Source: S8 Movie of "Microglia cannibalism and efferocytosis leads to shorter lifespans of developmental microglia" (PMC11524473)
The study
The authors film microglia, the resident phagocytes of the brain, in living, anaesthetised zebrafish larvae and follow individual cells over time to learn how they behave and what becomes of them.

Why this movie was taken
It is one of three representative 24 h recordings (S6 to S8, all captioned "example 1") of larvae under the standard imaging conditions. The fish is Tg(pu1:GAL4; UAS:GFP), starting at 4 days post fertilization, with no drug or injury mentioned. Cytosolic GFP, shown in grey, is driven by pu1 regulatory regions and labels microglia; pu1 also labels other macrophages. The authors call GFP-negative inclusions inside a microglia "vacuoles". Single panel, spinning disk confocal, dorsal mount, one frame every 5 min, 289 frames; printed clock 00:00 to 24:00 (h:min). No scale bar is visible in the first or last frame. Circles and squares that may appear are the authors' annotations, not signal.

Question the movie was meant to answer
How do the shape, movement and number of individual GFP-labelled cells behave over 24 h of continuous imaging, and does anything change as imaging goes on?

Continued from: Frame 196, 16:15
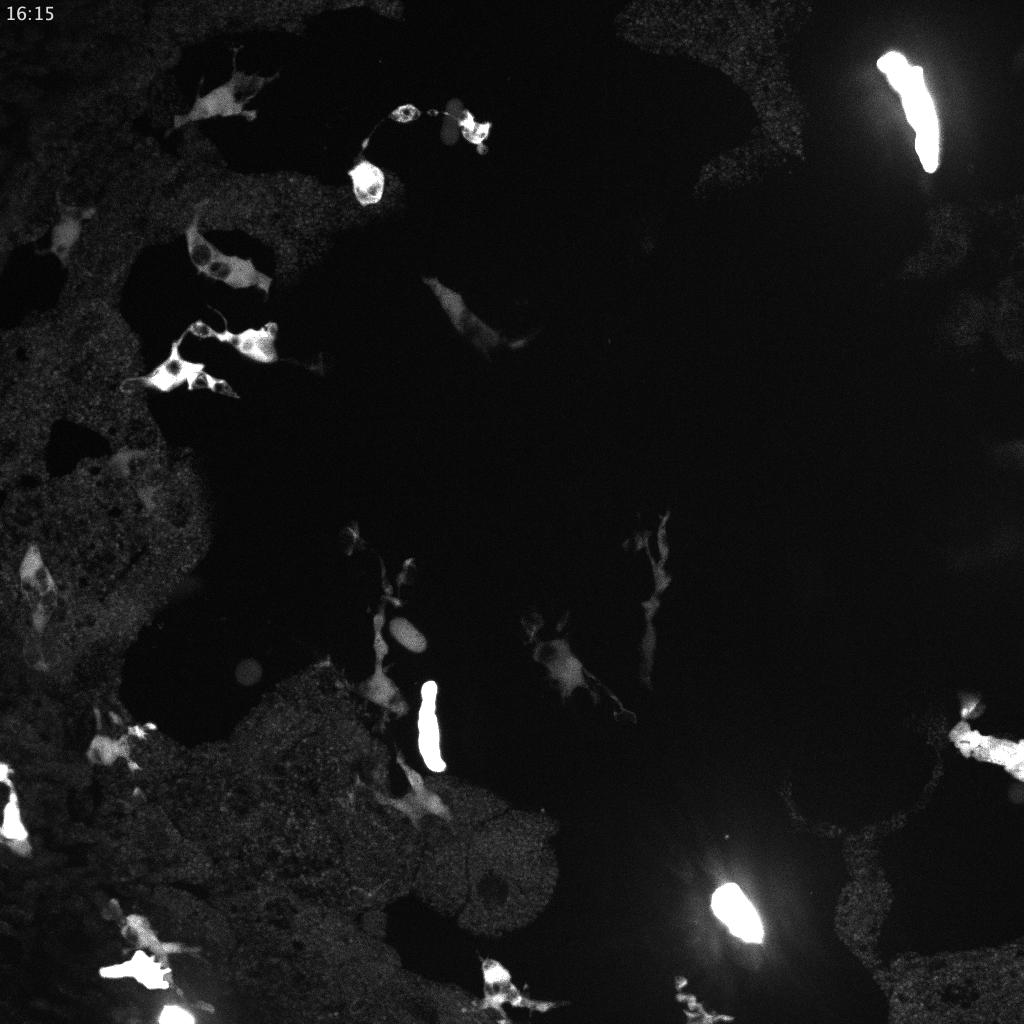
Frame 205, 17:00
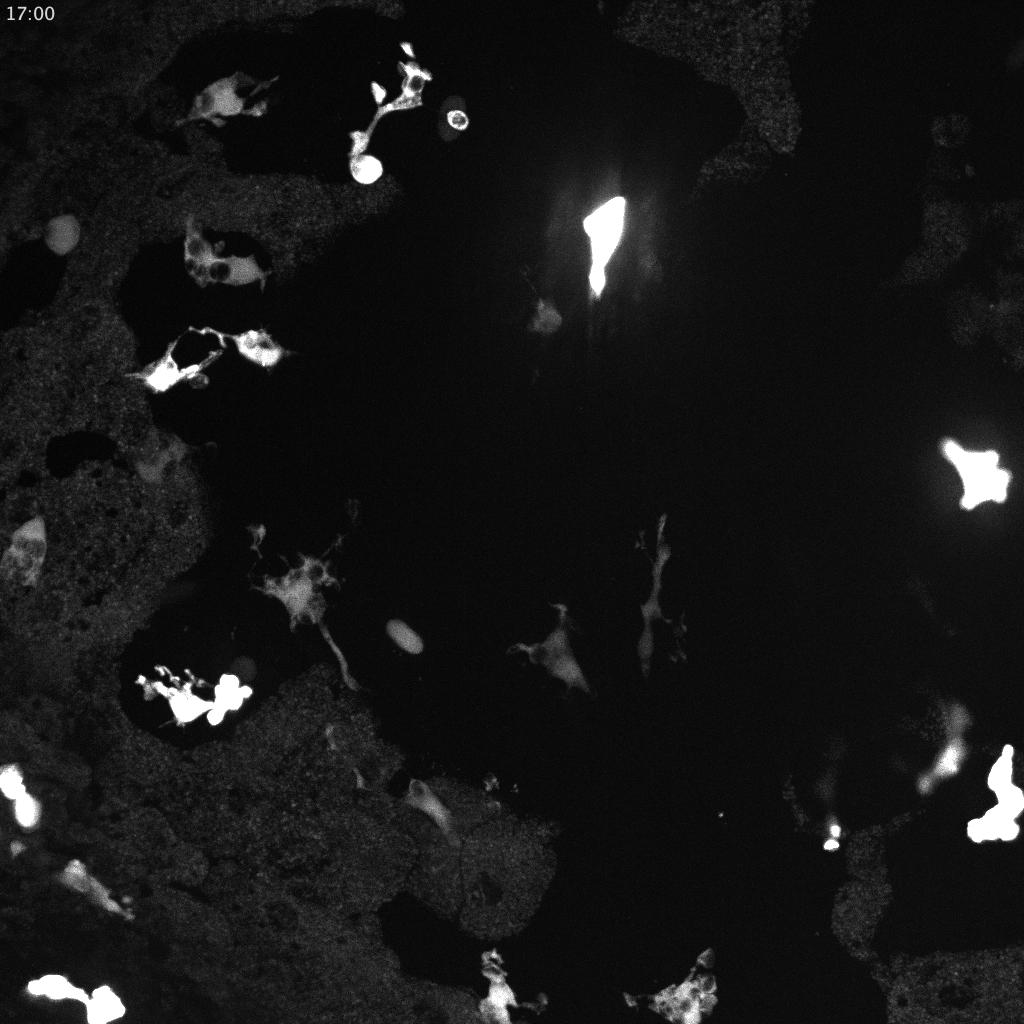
The midbrain microglia again move by following a branch. The cell beside the stationary oval extends a forked branch up and outward by 16:40, becomes a spindle by 16:50, and by 17:00 its soma is a branched star several widths away, trailing one tail. Anchorage of the branch followed by rear contraction would explain this.

In the top group, cytoplasm probably flows along the beaded thread: its middle node grows branches and vacuoles as the rounded body shrinks to a smooth sphere. The far end is now a detached GFP-rimmed ring, so early fragmentation remains possible. A dim cell at the far left rounds into a smooth oval by 16:45 and stays so; mitotic rounding, decline or a focal shift could explain it.

The thick cells are far faster: one apparently runs up the midline in about 30 min. The rod is gone by 16:20, probably crawling off as a lobed cell, which weakens my vessel-confinement reading. Bright cells now crowd the faint rounded body without removing it. I see no clear division or death.

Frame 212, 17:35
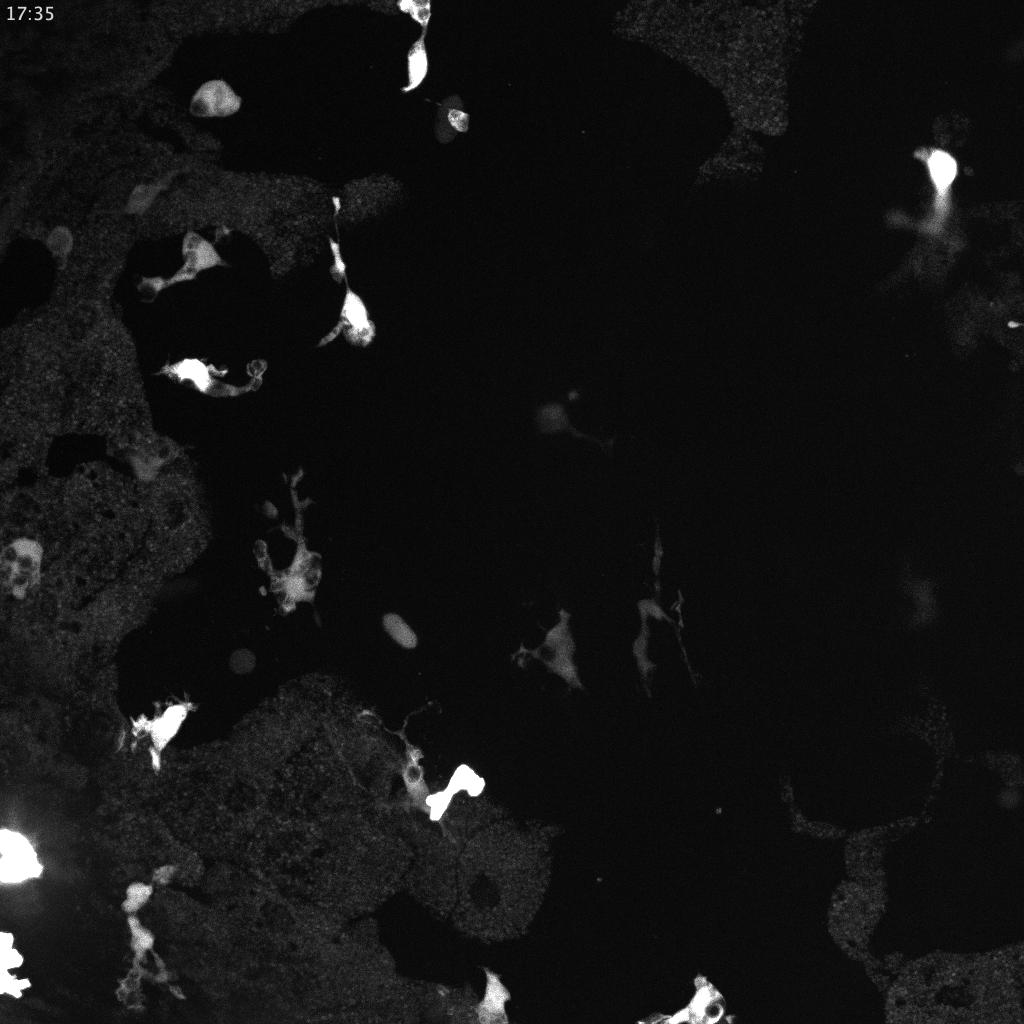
The far-left microglia divides. Its smooth oval clefts into two similar halves at 17:10, which pull apart by 17:20 and stay joined by thin strands at 17:25; by 17:30 one daughter has moved off as a flattened body and the other stays, dimmer and smaller. Rounding from about 16:45, cleavage and respreading fit mitosis rather than decline or a neighbour's arrival.

The top microglia reels in its own trailing part. Its smooth sphere stays on the beaded thread at 17:05 but is gone by 17:10 as the body thickens and moves upward. This favours rear retraction there, though the detached ring persists and condenses, so the far end was shed.

Other microglia relocate. One of the linked pair streamlines, leaves its partner by 17:25 and travels several soma widths toward the midline, trailing a thin beaded process, while the partner carries a ring-tipped branch. Actomyosin contraction behind an anchored front fits both.

The bright lobed cell disengages from its branched neighbour by 17:10 and crawls to the lower microglia by 17:20, fitting a patrolling leukocyte. The faint rounded body remains.

The upper-left cell loses its branches and becomes a smooth oval, so its fate is open. I see no clear death.

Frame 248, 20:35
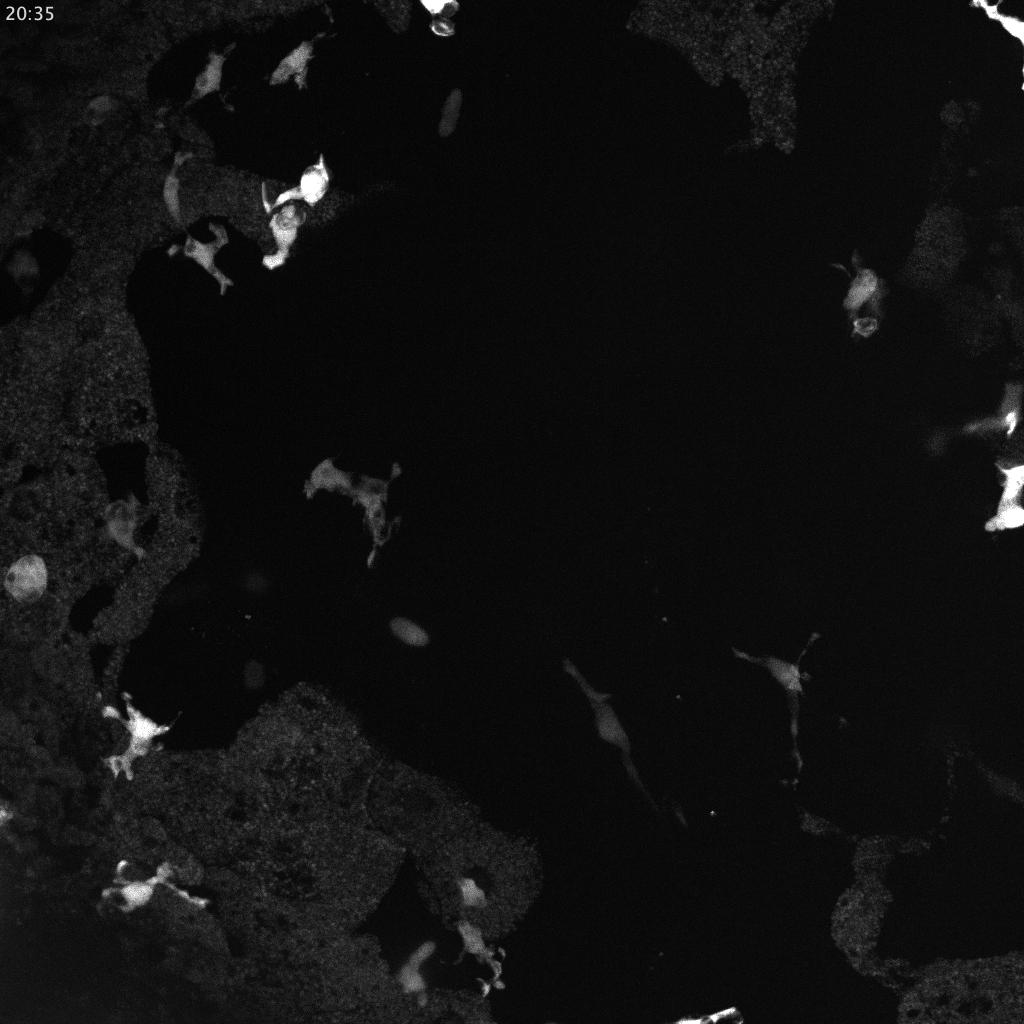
Two more microglia divide. The upper-left smooth oval lengthens and notches at 17:50, is two touching bodies at 17:55 and two small branched cells by 18:00-18:05, still surveying as a pair past 18:50. A neighbour below rounds up at 19:15, stays spherical to 20:00, becomes lobed at 20:05 and is two bodies by 20:10; a narrow bridge links them at 20:15 before one daughter migrates away upward. Both show rounding, cleavage and respreading, with cytokinesis falling inside one or two 5 min intervals. The far-left vacuolated cell has rounded by 20:35, its fate open.

The cell beside the stationary oval shifts its soma along its upward branch by about 18:35, then remodels in place, again fitting extend-then-pull migration. The bright left-hand microglia spreads a looped arbor against the faint rounded body at 18:35, then withdraws without removing it.

The shed ring does appear to be cleared: a bright microglia reaches it with a thin thread at 17:55-18:05, touches it at 18:15, and it is gone by 18:25. Uptake between frames is likely. Thick bright cells keep passing through. I see no clear death.

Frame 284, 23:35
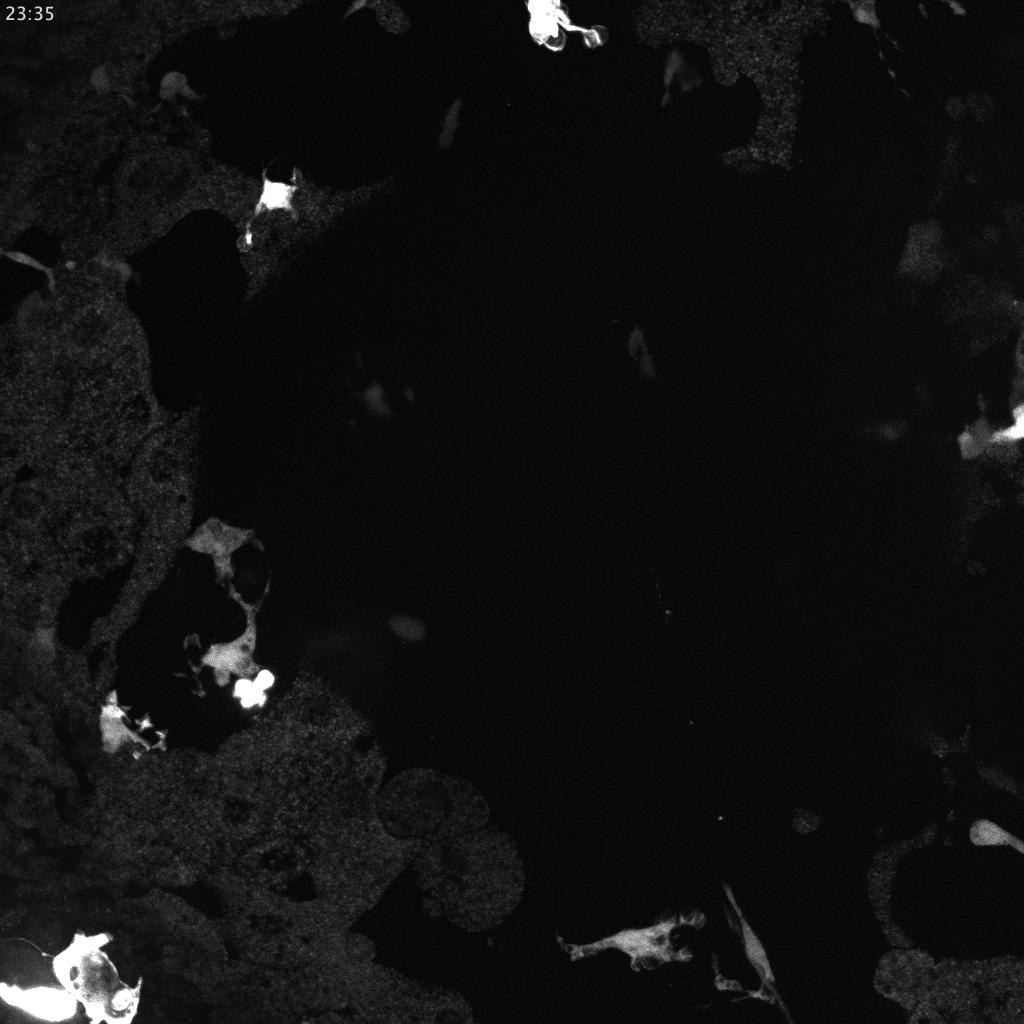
The far-left vacuolated microglia divides. Still round at 20:45, it is two touching spheres at 20:50, each with dark vacuoles, so the old cargo is shared between daughters. They put out branches by 21:00, separate by 21:10 and move off in opposite directions; neither can be followed after about 21:30, so their later survival is unknown. At least one of the upper-left pair apparently persists to 23:35.

The midbrain microglia sends a long branch down by 22:05 and by 22:35 its vacuolated body lies several widths along it, again fitting extend-then-pull migration. Two of its arms come down around the faint rounded body at 22:20-22:30 and the cell then settles on top of it. The body had already dimmed steadily for hours, so being covered explains its loss from view as well as engulfment does. A very bright lobed cell, probably an arriving leukocyte, touches this microglia at 23:35.

The bright upper cell stays put while its dimmer partner leaves by 22:05 and ranges inward. The lower-left microglia compacts, then by 22:10 apparently stretches into a forked form and migrates toward the midline. A large bright cell full of vacuoles there at 23:35 is probably a migrating phagocyte. I see no clear death.

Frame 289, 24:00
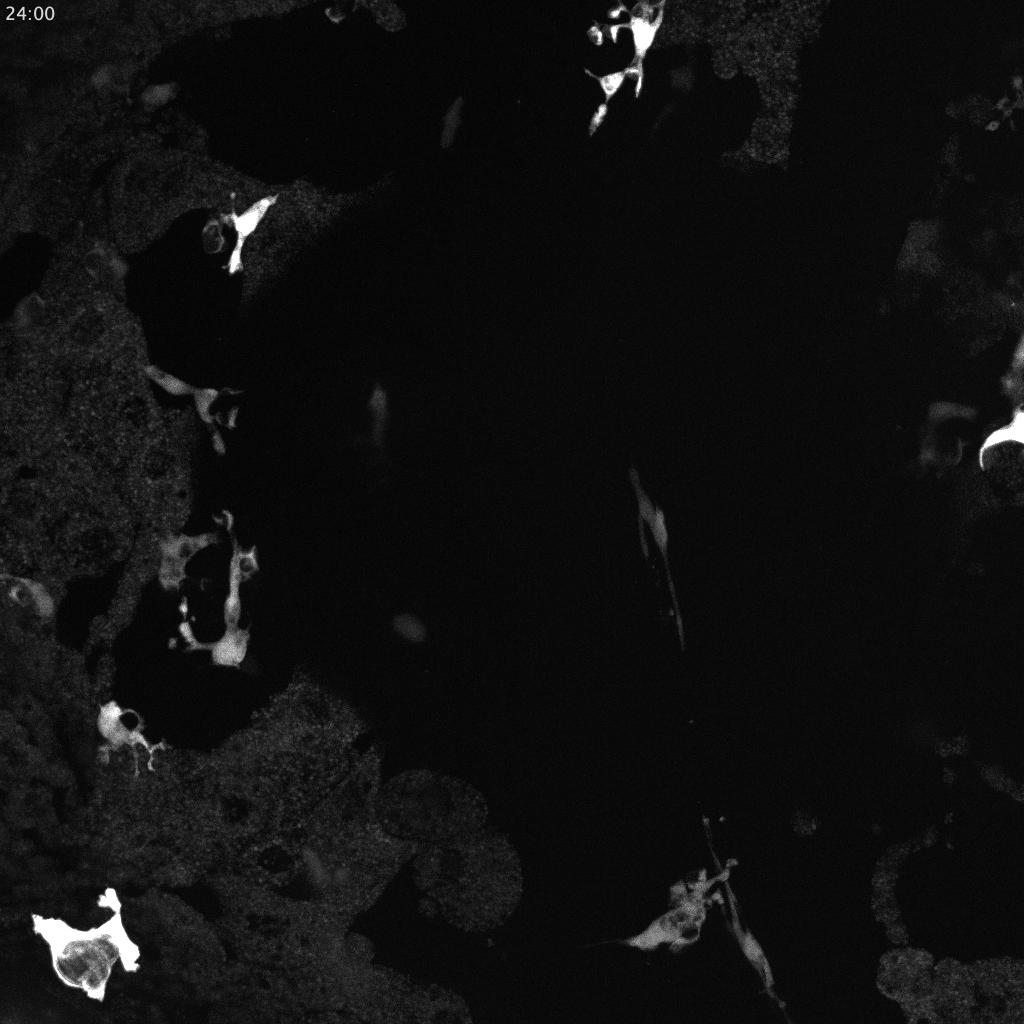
At 24 h the microglia are still migrating, surveying and forming vacuole-like structures, with no sign of a general shutdown. The small left-hand microglia curls a branch back on itself at 23:40, and by 23:50 it frames a round GFP-negative space that stays against its body. This is probably a closing phagosome, although no cargo is seen. A dim cell comes in from the far left by stretching ahead and drawing its mass along, and the bright upper cell shifts along its lengthened process, again fitting extend-then-pull migration. The two touching midbrain microglia lose their thin bridge by 23:45, and the lower one rebuilds long arms. As it draws aside, a dim patch reappears from 23:50 where the faint rounded body lay, so the body had probably been covered, not eaten.

The very bright lobed cell leaves that microglia, elongates and crawls into neighbouring tissue, fading by 24:00, probably with depth. This supports leukocyte transit.

I see no clear division or death here. Across the recording five microglia divided visibly and the authors marked three deaths, one followed by probable engulfment, but traffic through the imaged volume prevents a reliable net count.

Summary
Microglia in the larval brain alternate between surveying with branches and moving the whole cell. From 00:00 to 24:00 many extended, looped and withdrew processes. Several lengthened one branch and then brought the soma along it (clear by 04:20, 17:00 and 22:35), probably by anchoring the front and contracting the rear. Compact or spindle-shaped cells later reopened arbors, so these shapes are reversible. GFP-negative vacuoles moved with the cells, and rings closed at branch tips (03:35); this fits phagocytosis, though neuronal cargo is unlabelled. Groups formed by 12:50 and dispersed by 15:35.

Cells were also lost and born. A very bright central cell rounded, became speckled at 08:20–08:40, came to lie inside a neighbouring microglia from 09:15 and was replaced by that cell's large vacuole by 10:15, very probably death and engulfment. A dim cell rounded and faded at 06:20–07:00. Five microglia rounded and cleaved in two (06:45–06:55, 17:10–17:20, 17:50–18:00, 20:05–20:15, 20:50–21:10). Thick bright cells, probably other pu1-positive leukocytes, crossed the tissue much faster.

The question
Partly answered. Shape and movement are clear: branching, streamlining, soma displacement and vacuole-bearing forms recur from 00:00 to 24:00, with no progressive shutdown. The authors mark three deaths by circle-to-square changes (06:20, 07:05, 09:10; the third is hidden under another cell), none after 10 h, whereas four of five divisions fall after 17 h, so deaths do not accumulate with imaging. Net number is not answered. Separable labelled bodies fall from about 35 to 22, and from about 26 to 15 in S6, but these include leukocytes and other bodies, microglia leave, and background tissue drops out, indicating focal or tissue shift. Recordings without an unimaged control cannot show whether imaging altered survival.

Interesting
1. Microglia probably eat other pu1-positive cells. The corpse's phagosome shrank from about two thirds of the corpse's width at 11:15 to about half at 13:55 while its host kept branching; a shed fragment was contacted at 17:55–18:15 and gone by 18:25; and at 24:00 a bright phagocyte surrounds a nearly soma-sized inclusion. Whether all victims were microglia is uncertain. Photoconverting single cells, as in S5, with an acidification reporter, and following the eater's fate, would test this.

2. Microglia repeatedly touched one faint rounded body without removing it. It dimmed steadily, was covered at about 22:35, and a dim patch reappeared there at 23:50. They may discriminate live from dying targets by "eat-me" signals, or it may be a non-target or lie at another depth. Repeated contact is secure, selectivity a guess. Labelling phosphatidylserine and neuronal membranes in full z-stacks would separate these.

3. Blood-flow streaks, strong at 00:00 and 03:35, are last seen faintly near 08:15, while smooth ovals stay lodged; S6 also ends with stationary ovals. Circulation may have slowed, possibly stressing the microglia, but focal drift is at least as likely. A vessel reporter, heartbeat checks and drift-corrected stacks would decide.

